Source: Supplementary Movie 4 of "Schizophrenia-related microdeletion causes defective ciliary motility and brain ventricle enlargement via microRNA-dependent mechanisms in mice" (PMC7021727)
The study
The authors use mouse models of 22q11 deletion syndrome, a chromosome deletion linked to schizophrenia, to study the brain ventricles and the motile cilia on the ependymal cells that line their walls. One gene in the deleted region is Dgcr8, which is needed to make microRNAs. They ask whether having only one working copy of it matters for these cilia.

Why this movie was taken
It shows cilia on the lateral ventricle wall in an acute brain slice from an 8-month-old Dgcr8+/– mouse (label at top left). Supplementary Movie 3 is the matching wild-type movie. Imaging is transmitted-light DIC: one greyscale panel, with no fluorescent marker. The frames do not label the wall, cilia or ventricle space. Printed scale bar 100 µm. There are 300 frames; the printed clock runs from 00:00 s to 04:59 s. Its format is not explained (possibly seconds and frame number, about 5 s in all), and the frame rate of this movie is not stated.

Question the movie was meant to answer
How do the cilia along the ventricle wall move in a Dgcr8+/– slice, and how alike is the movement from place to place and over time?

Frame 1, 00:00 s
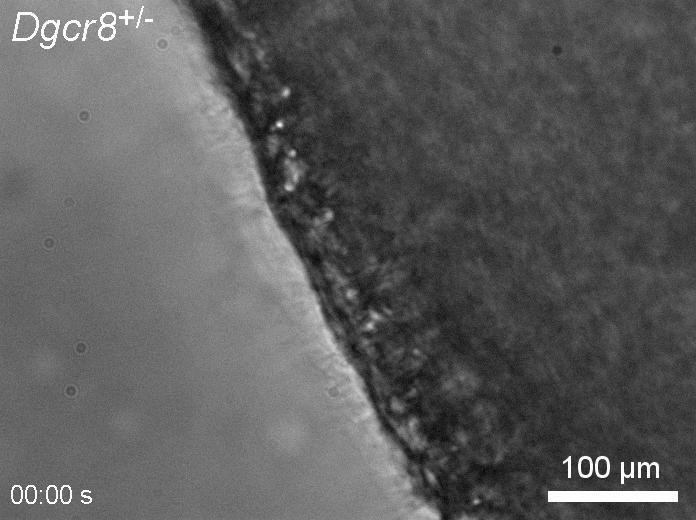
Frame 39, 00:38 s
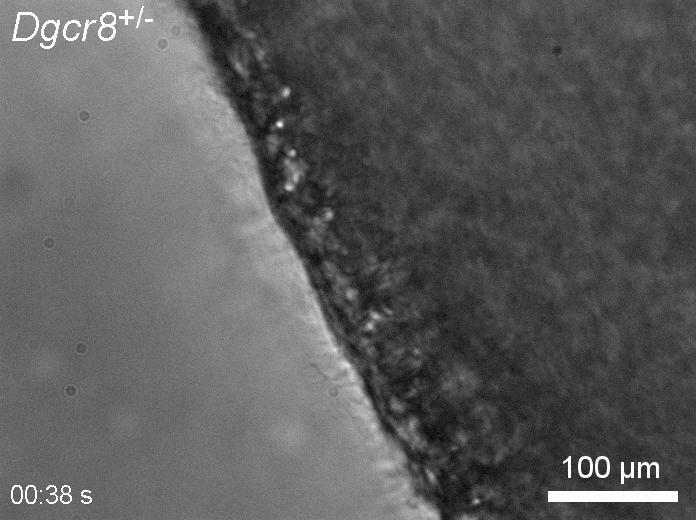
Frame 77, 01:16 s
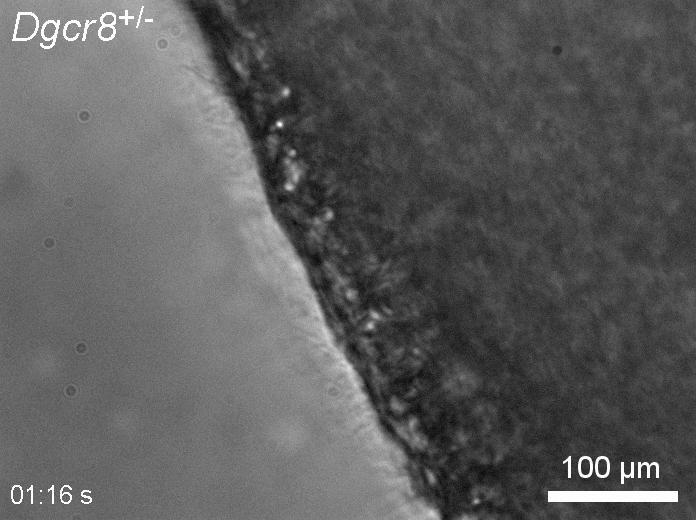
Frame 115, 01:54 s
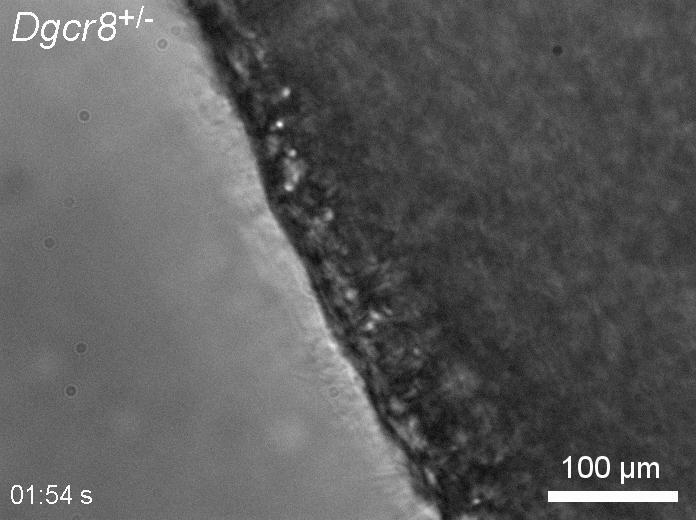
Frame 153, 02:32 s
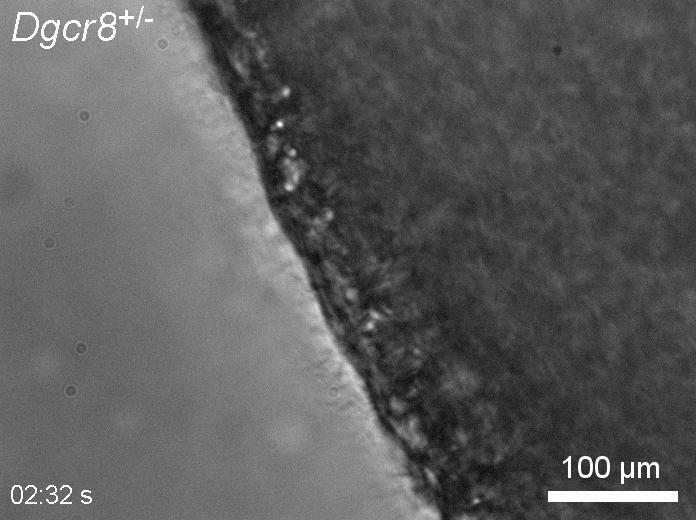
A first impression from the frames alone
Neighbouring ciliated stretches hold different sustained rhythms, forming domains about 30-60 µm long. Seen (notes and frame analysis): the pattern repeats about every 16 frames near the lower end, about 20 on the lower wall, 9-12 on the middle wall and about 5 at the extreme upper end. Each rhythm is shared over some tens of µm before it changes. Known: ependymal cells are multiciliated and neighbours can couple through the fluid. Inference: 30-60 µm would span a few cells, so coupling may stop at patch borders instead of spreading along the wall. This bears directly on how alike the beating is from place to place. It cannot be called a Dgcr8 effect, because the matching wild-type clip shows few resolvable repeats. Undersampling of faster strokes could also change the apparent periods.

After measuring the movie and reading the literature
Neighbouring cilia patches flicker at different rates
In one slice from one mutant mouse, short stretches of brain ventricle wall flicker at different rates from their neighbours, though only about a third keep the same main rhythm through the clip. The camera was probably too slow to give true beat rates, and such patchworks are already known.

What cannot be tested comes first: true beat rates, cell borders and genotype. The movie has no stated frame rate that I could find, no cell outlines, and one slice per genotype.

The ventricle wall is lined by cells carrying tufts of beating cilia. The first reader saw neighbouring stretches of a Dgcr8+/- slice flicker at different, lasting rates. In the straightened wall, 21 of 27 windows of 15 µm carry a rhythm stronger than matched noise. It repeats every 5.4 frames at the top, 9–12 in the middle, 20 on the lower wall and 24 at the bottom. Fluid, dust and deep tissue lack these lines. In 22 of 27 windows the spectrum matches its own place in the other half of the movie better than a typical other place; the average excess, 0.195, is above all 20 noise runs (maximum 0.052).

Several results go against the stronger wording. The main peak of the first half clearly recurs in the second in only 8 of 27 windows, and the best match is at or next to its own place in 11 of 27. Lines wander and fade. Some borders are gradual, rhythms overlap, and the 12- and 6-frame periods can be one rhythm and its double. The reader's 16-frame period is weak. Phase is shared well over distance in 1 of 8 stretches, so these are not, in general, synchronised units. The scale is nearer 15–50 µm.

The periods are not beat rates. The paper's line scans give about 20 Hz, and a passing particle fits a slow camera better than 60 frames per second, weakly (rescaled). Aliasing is likely. Still, it cannot split one steady rate into several unrelated ones, so true rates probably differ from place to place. That cells or small groups hold their own rates with weak coupling is inference; overlap in depth may contribute. That coupling stops at borders is untested.

One of three other cilia movies, the mutant whole-mount, repeats the pattern; neither wild-type movie does. Weak signal alone does not explain the wild-type slice: a mutant signal cut below its level still passes (0.250). Focus, optics and faster beating could, so no gene effect is claimed.

The paper reports 'more asynchronous' mutant movement and wide per-bundle rates, but I found no map along the wall. Frequency patches with coherence lost by 20–30 µm are known in zebrafish, and varying rates with local domains in mouse ventricles. Only the tissue and setting are new.

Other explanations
1. One beat frequency seen as different folded harmonics, 7%. For: near-2:1 pairs in some stretches (0.083/0.166, 0.092/0.185). Against: the top line falls from 0.190 to 0.173 while 0.049 stays within 0.045–0.054, with no fixed ratio.
2. Overlap in depth, about 40% as a contributor. For: edge view, overlapping lines. Against: it still needs sources with different rates. Untested.
3. Vibration, flicker or compression, 3% for the main lines. Against: control regions.
4. Coupling stopping at patch or cell borders (the reader's mechanism), 20%. Untested; different intrinsic rates with weak coupling fit equally well.
5. Genotype effect: cannot tell. For: neither WT movie shows stable local rates, and lower signal alone does not explain it: scaling the mutant to 0.3 and adding noise (std 2.42, below WT) still gives 0.250. Against: one slice each; WT differs in focus and optics, and faster, less stable aliases of faster beating would also erase the pattern.

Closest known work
Nearest: PMC9940908 (eLife 2023, opened). Zebrafish nose: beat frequency is heterogeneous but organised in stable frequency patches; a cell's cilia share similar frequency; coherence drops at about 20 µm (about 30 µm in adult brain tela choroidea). Same pattern, measured properly. What is left as new here is only the tissue (mouse lateral ventricle wall, edge view, Dgcr8+/-).
PMC11870595 (bioRxiv 2025, opened): mouse lateral ventricle at 65–120 fps; beat frequency varies across the field, domains of locally coordinated motion not coordinated between domains. Same tissue; domains are defined by beat direction and flow rather than rate. This removes much of the remaining novelty.
PMC5651853 (opened): 'remarkable variations' in lateral-ventricle beat frequency, three cell types (<30, 30–60, >60 Hz) with distinct locations.
PMC3555703 (opened): rat ependyma 27.7 Hz at 30 °C, 36.4 Hz at 37 °C; warns slow detection misses cycles and large apertures mix frequencies.

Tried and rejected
One oscillator explaining the three top-end lines (0.187, 0.38, 0.46): no consistent fit; opposite drifts suggest aliasing but do not prove it. A harmonic series as proof against aliasing: rejected, folded harmonics also fall on multiples. My first explanation that the WT slice is negative because its signal is half as strong: tested and rejected, though focus and optics remain. 'Sustained domains' as a blanket statement: rejected, 8 of 27 windows. 30–60 µm synchronised units: rejected, 1 of 8 stretches. Lines at 0.475–0.49: possible flicker. Particle speed as a ruler for frame rate: suggestive only.

